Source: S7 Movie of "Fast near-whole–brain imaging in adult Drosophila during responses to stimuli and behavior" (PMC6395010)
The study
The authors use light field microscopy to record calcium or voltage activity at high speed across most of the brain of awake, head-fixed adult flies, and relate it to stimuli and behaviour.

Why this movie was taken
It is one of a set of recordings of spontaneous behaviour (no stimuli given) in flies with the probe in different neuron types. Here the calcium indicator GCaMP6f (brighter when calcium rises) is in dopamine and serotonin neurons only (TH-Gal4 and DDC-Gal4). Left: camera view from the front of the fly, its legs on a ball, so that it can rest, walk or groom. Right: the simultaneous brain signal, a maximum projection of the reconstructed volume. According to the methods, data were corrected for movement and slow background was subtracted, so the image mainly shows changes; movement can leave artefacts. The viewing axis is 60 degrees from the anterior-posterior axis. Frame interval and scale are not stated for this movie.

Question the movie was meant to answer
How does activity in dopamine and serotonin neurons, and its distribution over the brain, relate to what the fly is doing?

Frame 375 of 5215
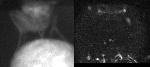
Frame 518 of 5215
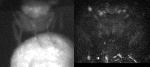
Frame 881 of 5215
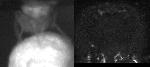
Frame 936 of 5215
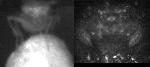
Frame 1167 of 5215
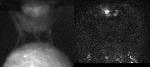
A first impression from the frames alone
The deep spot seems to have a mirror partner with its own, different activity. The notes follow one deep spot, but frames 375, 1490, 3427, 3576, 3725, 3874 and 4841 show another just across the midline. In 375, 1490 and 3725 it is lit with an elongated lateral patch on its own side, and in 1490 it is drawn out like a short process. In 1341, 2086 and 3278 it is visible with little or no signal in the main spot. Inference: a left-right pair of homologous neurons may fluctuate independently at rest. Sampled frames are few, so the coupling on this side is suggestive only.

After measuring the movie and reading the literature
Opposite-side fibres flicker independently in one fly
In one fly, two thin fibres on opposite sides of the brain each flicker in step with a branched area on their own side but not with each other, while the small spot the first reader mostly took for the mirror partner lies on the midline and is unrelated.

What cannot be settled comes first: this is one fly, one left and one right fibre, every ninth frame, with no depth. Whether the two are homologous cells, and which transmitter they use, is untested. The only other suitable movie, S6 (dopamine driver only), shows no such fibre.

The question was whether a small deep spot has a mirror partner with its own activity. The spot the reader followed in most frames is there, but it lies on the midline (x about 110; axis 110-111.5), not opposite the main spot. It correlates with neither arbor, nor the main spot, nor the lateral patch (all |r| about 0.1 or less), and no superior partner region holds up out of sample (0.19, 0.06). It may be a neurite or an artefact. The elongated lateral patch is mostly a separate source: in 16 quiet events it coincided with the midline spot 0 times and with the fibre below twice. The three frames that suggested the link were an unlucky sample.

The 'short process' in frame 1490 is the useful find. It belongs to a thin fibre joining a right superior V-shaped arbor and soma-like blob to the ventral midline. The main spot gives a similar picture on the left, and ICA recovers both. In 431 quiet frames the left spot follows its own arbor (0.88, 5 of 5 segments) and not the other (0.04); the right fibre follows its own (0.75, 5 of 5) and not the other (-0.01). With arbors chosen in one half and tested in the other, own-side values are 0.90/0.90 and 0.84/0.74, cross values -0.03 to 0.11. By events, 15 of 20 left and 18 of 25 right events include the own arbor; 4 of 20 and 2 of 25 the opposite one; joint events are 2 against 1.2 by chance. Left and right fibres are uncorrelated at every tested lag, though each trace is reliable and two other bilateral groups in this brain are synchronous (0.87, 0.82).

Against a clean story: the arbors and blobs still share r of about 0.15; right-side coupling rests on transients (rank r 0.44) and falls to 0.50 during movement; mirror geometry is off by 4-5 pixels, so two different cell types remain possible.

The source paper reports only more background activity unrelated to behaviour, and one-sided voltage components in other flies. The nearest known item is a 'large SMP neuron projecting to ventral regions' in Aimon 2023. What is left as new is the near-zero left-right correlation, in one fly. The public raw volumes and a Trh-driver fly would test identity.

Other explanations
(a) Reconstruction noise or fixed pattern. For: M and S about 2 px wide, lattice texture, bottom-edge structures change at splices. Against, for M and X: out-of-sample coupling of 0.74-0.90 to distant arbors versus at most 0.28-0.34 for random ROIs. 0.03 for M/X. For S it remains open, about 0.5: no partner region found and alternating speckle in its map.
(b) Movement artefact. Would be shared by both sides; quiet-frame M-X about 0, and M-own is 0.89 even in movement frames. 0.03.
(c) Two different cell types that happen to lie on opposite sides. Favoured by imperfect mirror geometry and shape. Not excluded, 0.35.
(d) Leakage, second spot following the first at a fixed ratio. Refuted: r about 0 at every tested lag.
(e) Second spot coupled to the lateral patch. S 0 of 16 events, X 2 of 16: refuted for S, at most weak for X. Best superior partner of LatR out of sample 0.09/0.33.
(f) Coordination faster than 9 frames or over minutes: not testable here.

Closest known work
Nearest: PMC10168698 (Aimon 2023, opened). Table 2 lists 'SLP-SMPproj, large SMP neuron projecting to ventral regions' (Trh-F-700011, Trh-F-000083; found in TH and Trh lines), a plausible match by description only, and it compares left and right components during turning. Left as new: near-zero left-right correlation at rest for such a pair, in one fly.
PMC6395010 (source, opened): one-sided TH+DDC voltage components (S26), no left-right comparison.
PMC10495430 (Schaffer 2023, opened): residual activity is sparse and often bilaterally symmetric; here the pair is uncoupled.
PMC4393157 (Tschida 2015, opened): dopaminergic descending pair with SEZ somata and arbors, tracking leg movement; poor match.
PMC8139827 (Janu-AstA, SEZ to SMP; not opened, abstract): similar route, peptidergic.

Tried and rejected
Midline S as mirror partner: wrong place, no own-side coupling. Lateral patch as companion. Exact pixel mirror of M: empty. First ROIs on the outer groups, which are bilaterally synchronous, gave M-oL 0.48 and X-oR 0.25; the arbor ROIs then came from seed maps of the same data, so the claim was rerun with ROIs chosen out of sample and held. S6 superior left/right: broad ROIs r=0.69, peak pixels 0.11 at mismatched locations, not used. Upper-right corner ROI invalid. Not runnable: second TH+DDC fly, full frame rate, depth, cell identity.

